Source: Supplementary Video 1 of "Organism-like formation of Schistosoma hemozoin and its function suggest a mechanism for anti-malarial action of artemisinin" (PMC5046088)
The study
The authors isolate hemozoin granules (SHGs, iron-containing heme crystals combined with lipid) from the gut of adult female blood flukes, Schistosoma japonicum, and examine them by light and electron microscopy, in the worm gut and mixed with cells in vitro.

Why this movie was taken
It belongs to the in vitro incubation experiments, in which filtered SHGs are mixed with erythrocytes in RPMI-1640 medium at 37 °C, without added enzymes or proteins. In some cultures more erythrocytes, or supernatant of broken erythrocytes, were added later; whether this was done in the filmed culture is not stated. The view is a single light-microscope field with no fluorescent marker. SHGs are recognised by their natural dark brown colour; the paper describes recently ingested erythrocytes as biconcave discs. The erythrocyte donor species, magnification, frame interval and total duration are not given for the movie, and the two frames checked show no clock or scale bar.

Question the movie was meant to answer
When erythrocytes and hemozoin granules are kept together in culture, does the appearance, number or position of either change over time, and how?

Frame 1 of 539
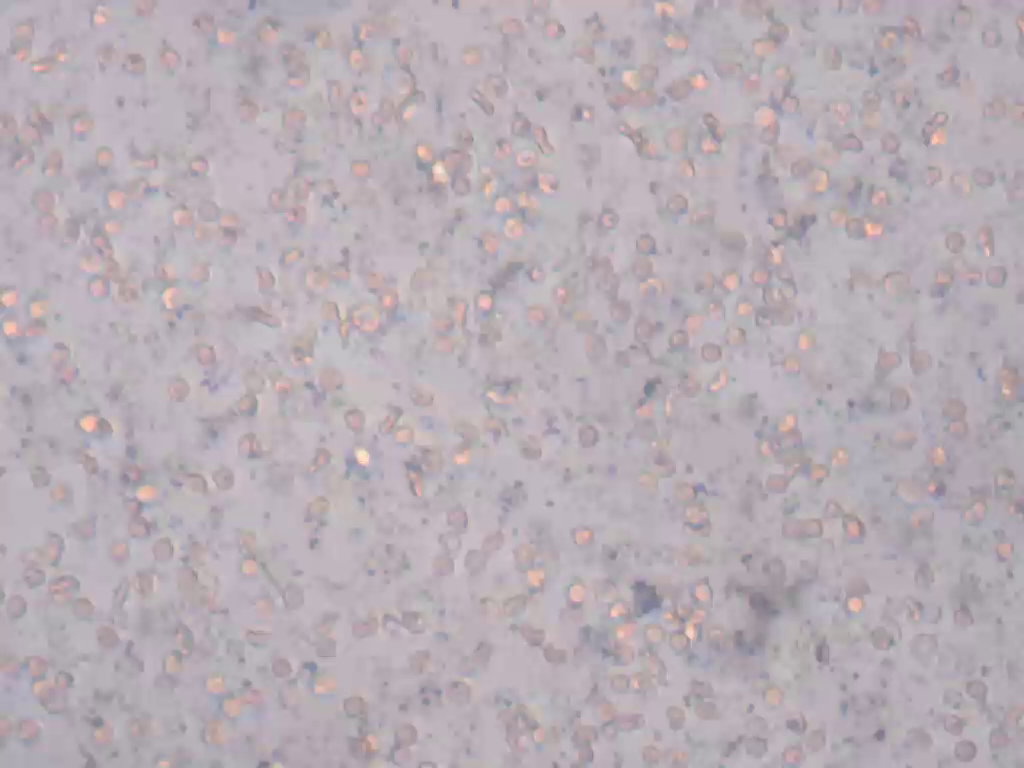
Two parts of the blood fluke's meal are together here without the worm: erythrocytes and hemozoin granules filtered from the gut of adult females. In the living female, swallowed erythrocytes are broken open, gut proteases digest the hemoglobin, and the freed heme, which is toxic and damages membranes by oxidation, is crystallised with lipid into hemozoin. That pigment is usually regarded as an inert waste store. With no enzymes or proteins added, the culture tests whether granules and erythrocytes affect each other directly, by adhesion, lysis of the cells, or growth or clumping of the pigment.

At the start, most erythrocytes appear intact and dispersed. Many lie flat as rounded discs, while narrow rod-like profiles are probably discs seen edge-on. The brightest cells are probably refracting light at a different focal depth, so brightness alone does not report their condition. Some fainter outlines could be cells that have lost hemoglobin, or simply cells out of focus. The dark specks between cells are probably single granules or small groups, and the few irregular dark masses are probably aggregated granules. Several erythrocytes lie beside the largest mass, but one frame cannot separate binding from chance settling. Lasting contact, fading cells or growing clumps would show interaction.

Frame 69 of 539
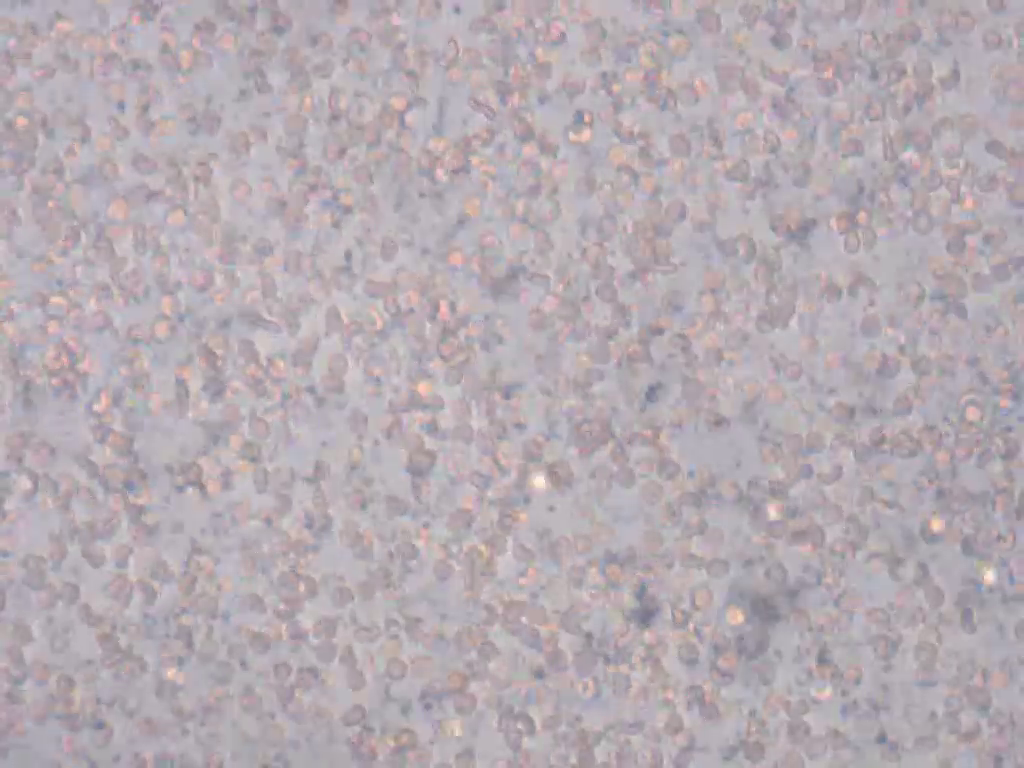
Erythrocytes are accumulating on the floor of the culture, probably because they are denser than the medium and sink out of suspension. Mature erythrocytes do not divide, so the crowding must come from cells arriving; settling fits its field-wide build-up, which is steepest over about the first 30 frames and slower later, though cells drifting in or added just before filming could contribute. As they arrive, more cells lie as dull, flat discs, touching or overlapping in small groups, while strongly refractile ones become fewer. This supports focal depth, rather than cell condition, as the source of most of that brightness.

The large hemozoin aggregates keep their places and approximate size, so they probably rest on the floor already. Erythrocytes do not gather preferentially around them: the bright group beside the largest mass thins out. One refractile cell, however, comes to lie against that mass at about frame 32 and is still there at the end, either stuck to the pigment or lodged against it. Widespread lysis is not evident. Fine granules are harder to see, but overlying cells may hide them, so their loss or uptake cannot be inferred.

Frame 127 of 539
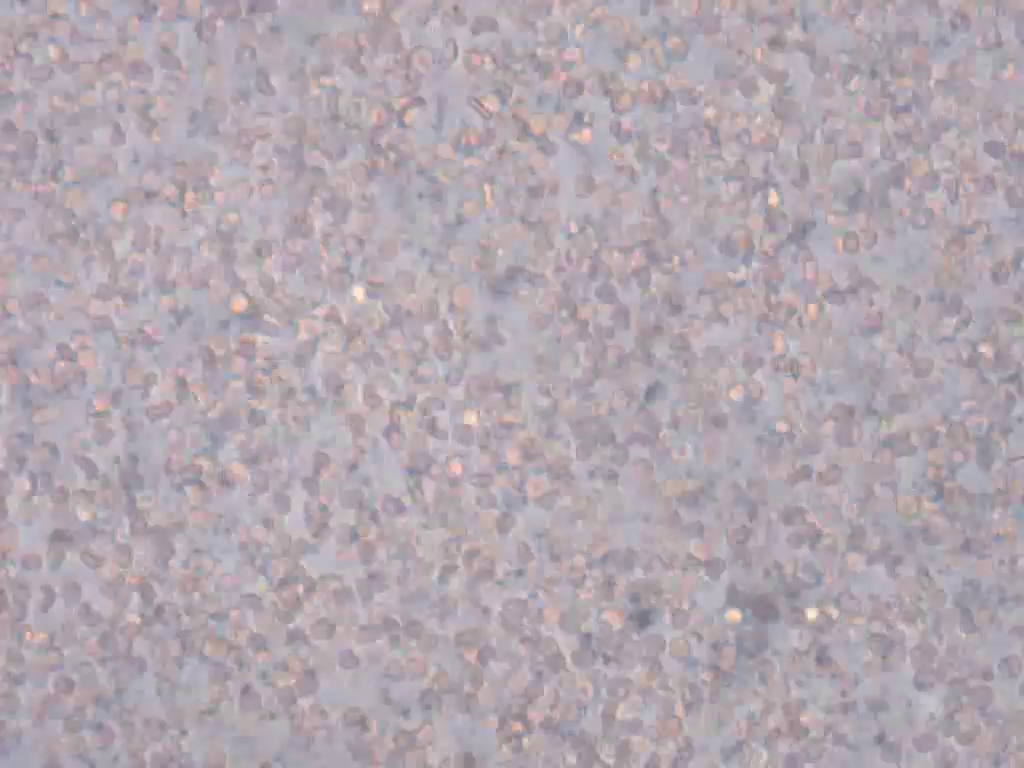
Erythrocytes are still settling, but more slowly, and the floor is becoming a crowded, partly overlapping layer. Clear spaces narrow modestly across the field as more dull discs fill them. Most of the brightest isolated cells disappear from their earlier places while others appear elsewhere, as expected if late arrivals are still sinking or drifting through other focal depths.

One refractile erythrocyte is an exception: the cell that came to lie beside the largest hemozoin mass stays there throughout. It could be stuck to the pigment or simply lodged against it; a second bright cell nearby at the end has no comparable history of contact.

The large aggregates keep their positions without clear growth. Some look paler and less distinct, probably because erythrocytes now overlie them, with softer focus also possible, so this is not evidence that hemozoin is dissolving. Most discs retain visible bodies, and widespread lysis is still not apparent.

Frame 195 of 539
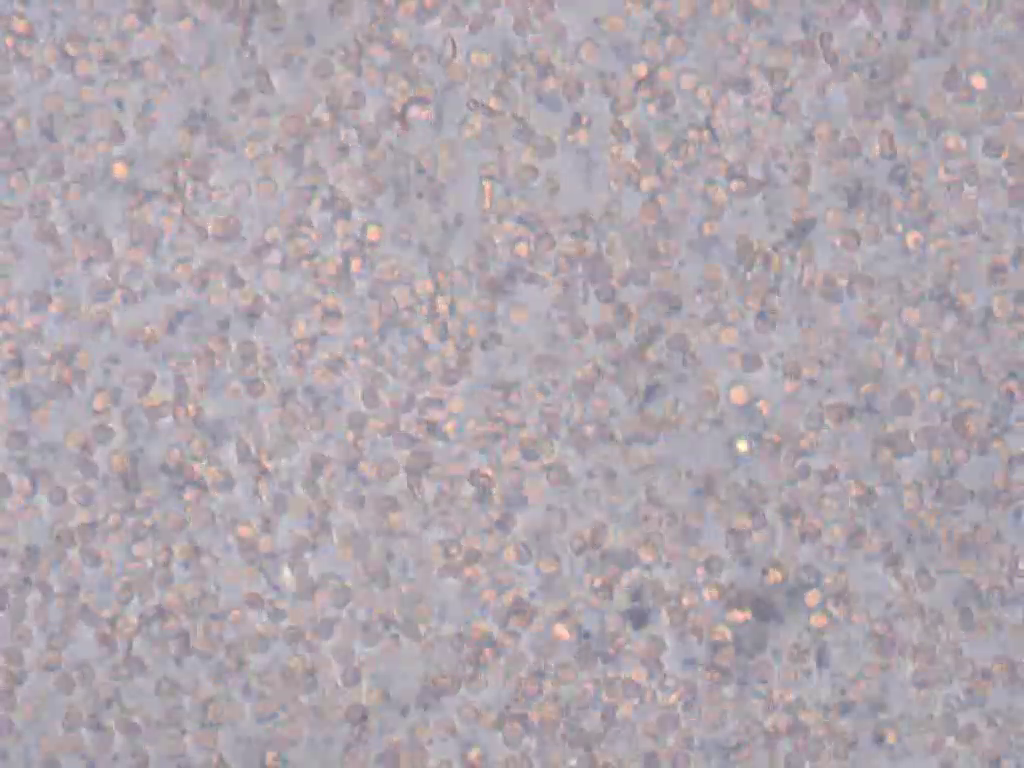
The erythrocyte layer has stopped getting denser and, late in the interval, opens very slightly, while more cells look compact, round and refractile. The cells could be rounding up, which shrinks their footprint and makes them refract more strongly; they could also be arriving above the crowded floor, or a change of focus could account for part of the look. In other work, hematin, an oxidised form of free heme, makes human erythrocytes spherical and at higher doses lyses them to ghosts (PMC10969559), so rounding would be a plausible response here, but nothing in the film measures free heme. One very bright cell does appear abruptly in a clear space at about frame 188, which fits arrival. No cell can be followed through bursting, so lysis remains possible but unshown.

Around the largest hemozoin mass, several refractile erythrocytes now lie close to or against its edge. The cell on one side keeps its place throughout, its contact now lasting more than 150 frames, although its outline becomes more elongated. A bright pair on the opposite side also holds for most of the interval and is gone by the end. Both suggest local retention, without showing adhesion. The large aggregates stay put without clear growth, giving no sign of new pigment forming or dissolving.

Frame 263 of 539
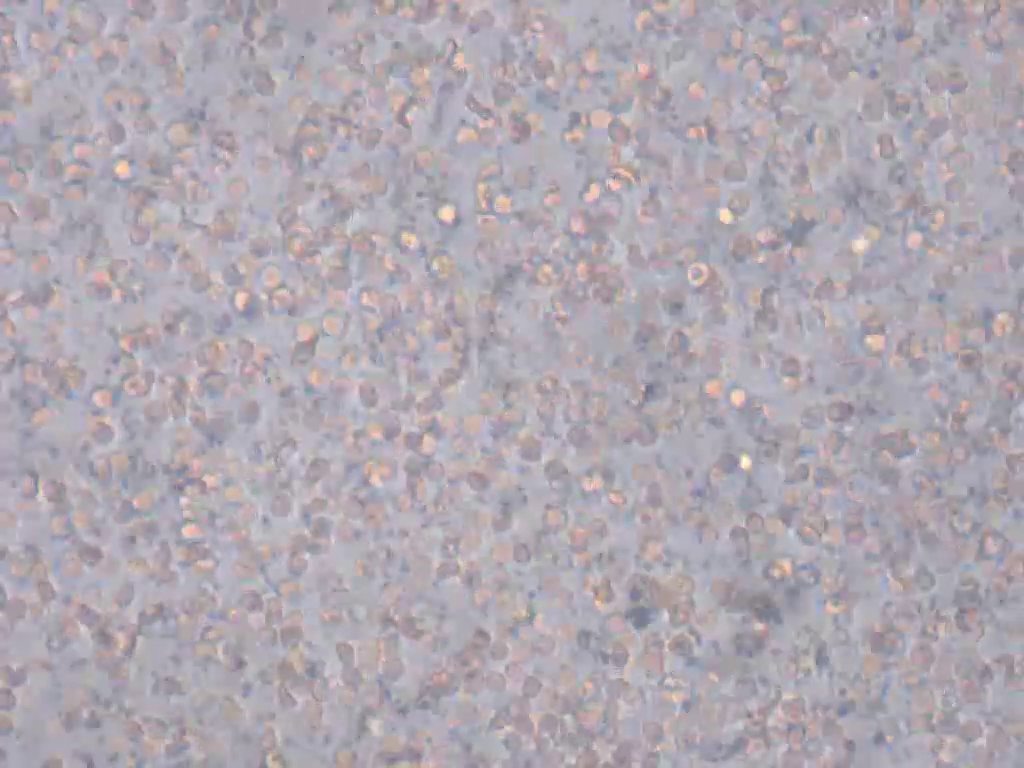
The erythrocyte layer is now roughly steady in density but restless: refractile cells become more numerous and peak around frame 250, while the pattern of cells reshuffles about as fast as at any time since the early build-up. Most bright cells come and go at any one spot, as tumbling, shifting or fresh arrivals passing through focus would produce; rounding-up could contribute but cannot be followed in a single cell. No burst or lasting pale ghost can be traced.

Some newcomers become fixed. The very bright cell seen at the start slides about one cell width, then stops by about frame 225 and holds. A ring-like cell appears beside a resident flat disc at about frame 253 and also stays. These have probably stuck to the floor.

At the largest hemozoin mass, the refractile erythrocyte that had lain against it since about frame 32 is lost: its bright profile shrinks to a small spot at about frame 208 and is gone by about frame 246. It may have lysed, tilted, been covered or moved off; the change is too poorly resolved to choose. A different refractile cell near another edge remains, so retention there is selective at most. The large aggregates stay anchored without clear growth; their paler edges probably reflect focus or overlying cells.

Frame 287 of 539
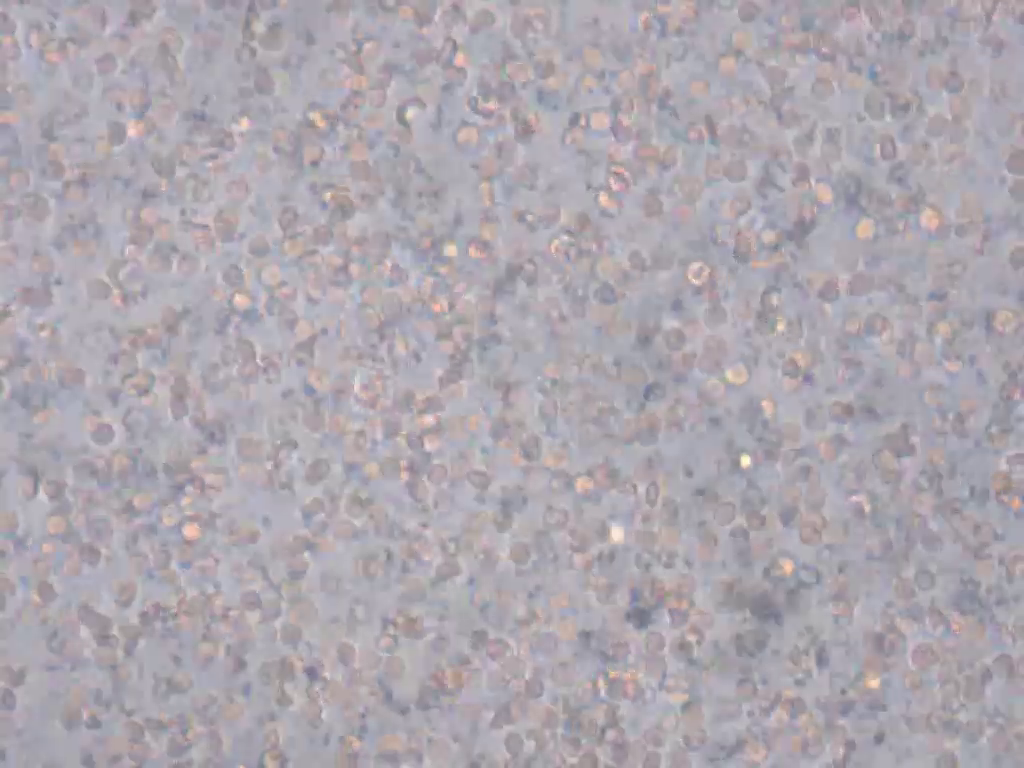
The erythrocyte layer begins to thin: gaps between discs widen modestly, most clearly in the middle of the field, and refractile cells become clearly fewer. Because the layer opens while bright cells decline, rounding-up alone, which should leave more compact bright cells, is now a poor explanation. Erythrocytes are probably leaving this plane, by drifting away if the medium is moving, or by lysing and losing the hemoglobin that gives them contrast. A few pale, rimmed outlines could be ghosts, but none can be traced back to an intact cell, so lysis remains unproven.

A minority of erythrocytes hold fixed positions while their neighbours turn over, including a ring-like cell and a very bright compact one. Since these lie away from large granule masses, sticking does not require visible hemozoin. At one edge of the largest mass a refractile cell also keeps its place, while another bright spot on that mass is lost. The large aggregates stay anchored without convincing growth, so the opening of the layer is not matched by visible pigment gain.

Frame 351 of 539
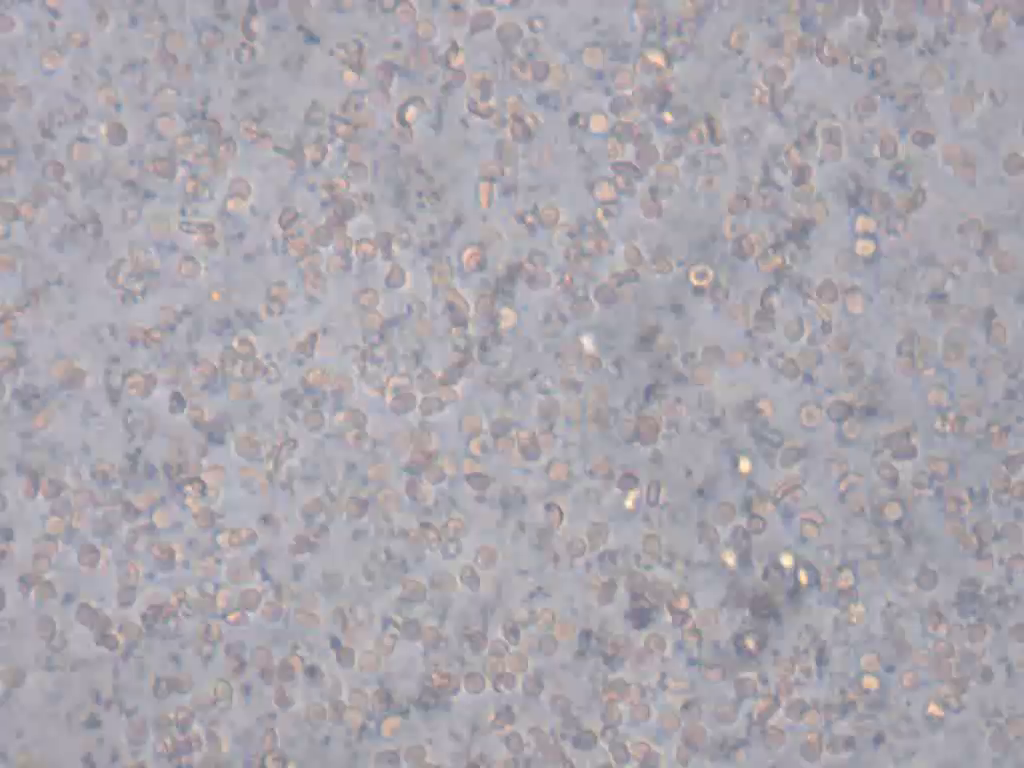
Erythrocytes leave the layer faster here than in any earlier stretch: recognisable flat discs fall by roughly a fifth, and clear patches widen among those that remain. A subset is clearly anchored: the ring-like cell, the very bright compact one, a curved-rim cell and an edge-on disc all keep their places. Probably these adhere to the floor, or to fine pigment too small to resolve, while loosely resting neighbours are lost. Settled cells need some movement of the medium to leave, so drift implies flow or disturbance; most remaining discs keep solid bodies and none can be followed from intact to ghost, so neither drift nor lysis is established.

Close to the largest hemozoin mass, a bright erythrocyte arrives at about frame 295, slides along the flank past its neighbours and by about frame 323 stops and holds. Two or three more bright cells appear around the mass near the end. Arrival followed by arrest revives the possibility of local retention, though the newest cells could be passing. The large aggregates stay fixed without clear growth. Small dark specks show more readily in the opened spaces, which fits granules previously hidden by cells and need not mean new pigment.

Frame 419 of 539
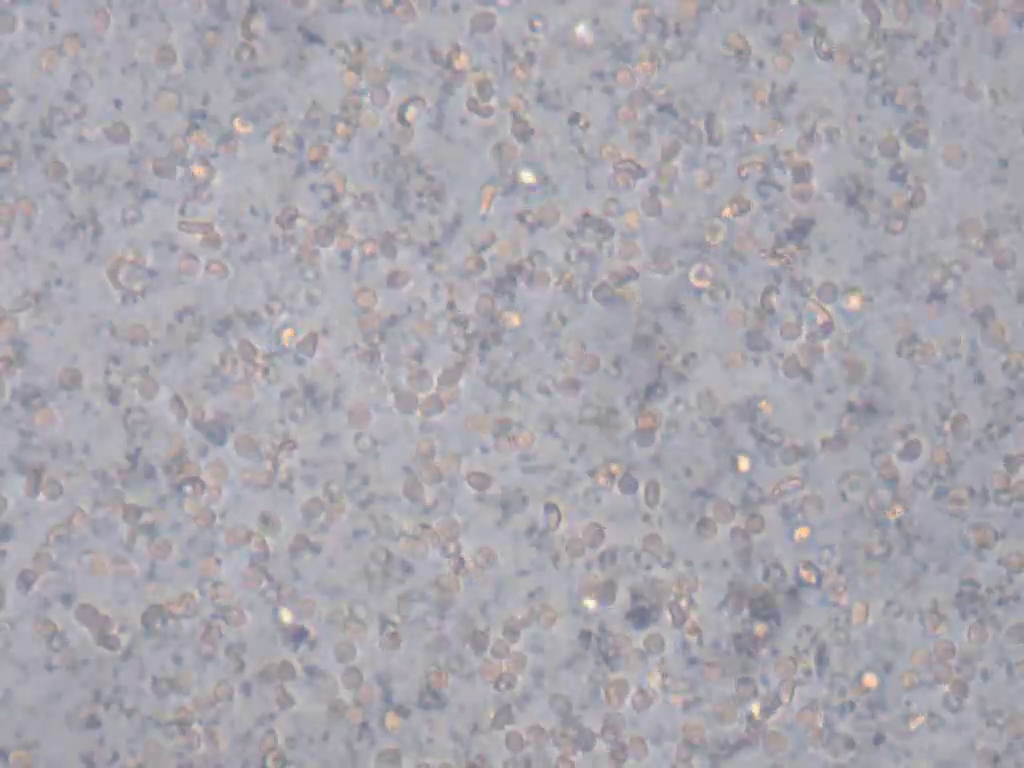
Erythrocytes keep leaving the layer, more slowly toward the end, and the clear patches between discs are wider than at the start of the interval. The loss is no greater near the hemozoin masses than far from them, beyond what the small numbers there allow, so it gives no sign that large aggregates destroy nearby cells. Some bright round cells disappear between sampled moments, and dull discs become sparser, but no lasting ghost marks where a cell was. Detachment by flow and lysis both remain possible.

The anchored subset persists: the very bright compact cell, the curved-rim cell and edge-on discs hold their places. The ring-like cell also stays, but its dark centre partly fills with brightness at the end, probably through tilting or a focus change.

Beside the largest hemozoin mass, two refractile cells stay close to one edge while other bright neighbours go, strengthening the case for selective local retention without proving adhesion. The mass itself neither moves nor clearly grows. Fine and clumped dark material between cells is now more extensive than in the first frame, when discs were fewer, or in the early layer, when they were slightly more numerous. Uncovering of hidden granules may therefore not be the whole explanation; granules that settled late or clumped, cell fragments and new pigment are alternatives.

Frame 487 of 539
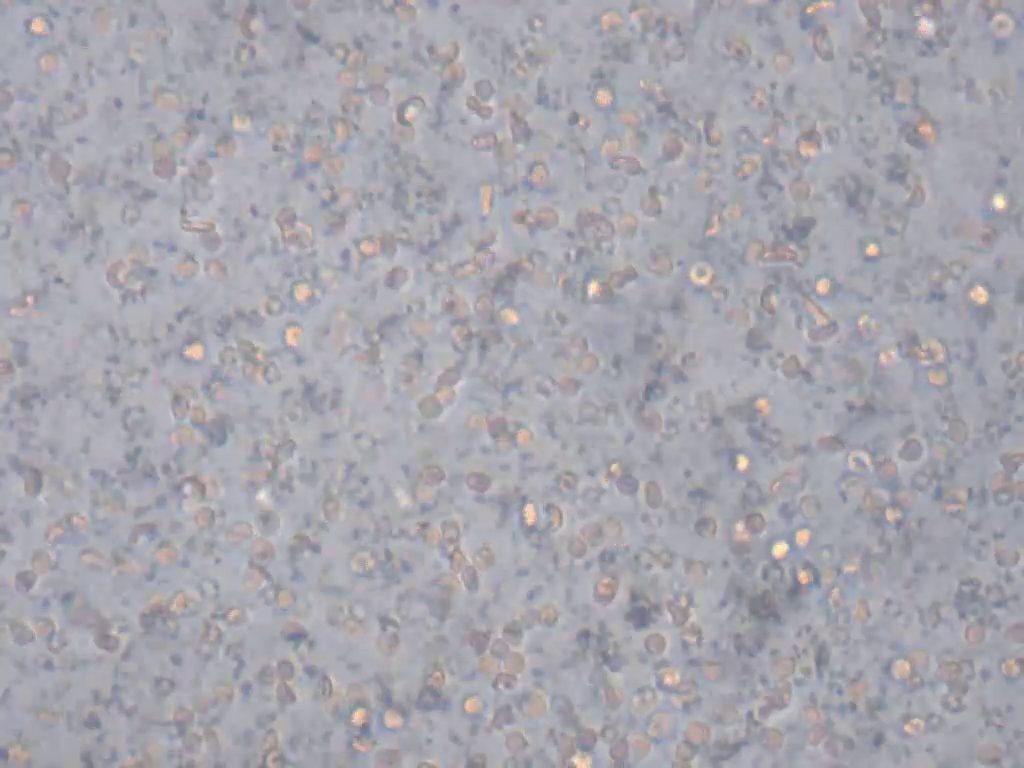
Fresh erythrocytes are reaching the floor layer: compact refractile cells become clearly more numerous from about frame 430, and several can be seen arriving. A pale glow appears near the middle of the field at about frame 442 and condenses within a few frames into a compact bright cell; another glow beside the largest hemozoin mass at about frame 456 does the same. This is what a cell sinking into focus should look like, so rounding-up of flat discs is not needed to explain the increase, and no flat disc can be followed becoming a bright sphere. One bright cell near a granule clump then turns into a duller, rimmed disc almost in place, as expected if it settles or tilts flat. Overall numbers of flat discs change little, although a small disc cluster near the middle of the field loses members. Lysis is again not shown.

Some bright newcomers hold nearly fixed positions over successive moments, probably stuck to the floor, while the one near the middle of the field is gone before the end. The arrival beside the largest hemozoin mass joins the two retained cells and stays, so retention there looks more persistent, though similar sticking occurs away from it. The ring-like and curved-rim cells stay anchored, and the large aggregates neither move nor clearly grow.

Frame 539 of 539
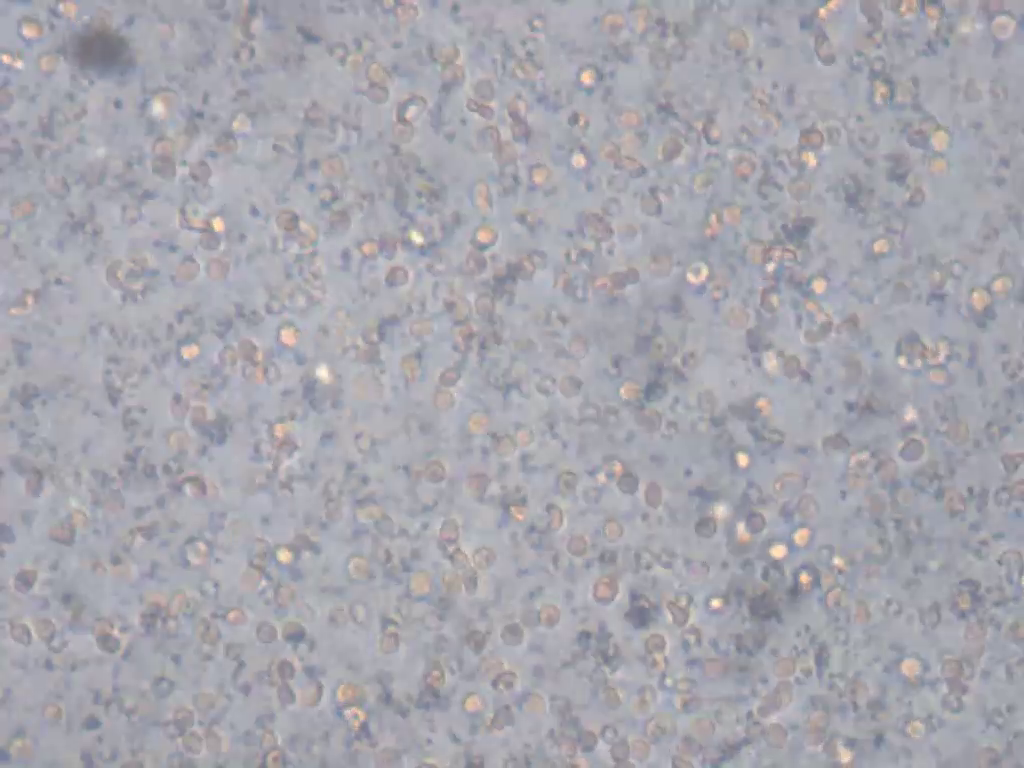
Erythrocytes are still exchanging between the floor layer and the medium above, and here settling can be followed repeatedly. A very bright cell appears beside a fixed edge-on disc midway through the interval, then turns from a pale glare into a duller compact body in place. Another appears as a diffuse glow beside a small hemozoin clump at about frame 499, sharpens, and lodges against the clump as a rimmed, duller cell. Both behave as cells that sink through focus and land, so at least some new refractile cells are arrivals and rounding-up is not needed to explain them. Meanwhile a small disc group loosens, and no cell can be traced to a ghost.

The retained erythrocytes beside the largest hemozoin mass stay, with other bright cells appearing nearby, but bright cells far from it hold their places equally well, so adhesion specific to pigment remains unproven.

A dark body as wide as the large aggregates appears at about frame 519 as a diffuse shadow, travels sideways by three to four cell widths while becoming darker and more compact, and stops by about frame 530. It is probably a granule aggregate, or debris, carried in by moving medium and sinking toward the floor, rather than pigment growing in place. The established large aggregates neither move nor clearly enlarge, so the film ends with exchange and selective retention, without demonstrated lysis or hemozoin growth.

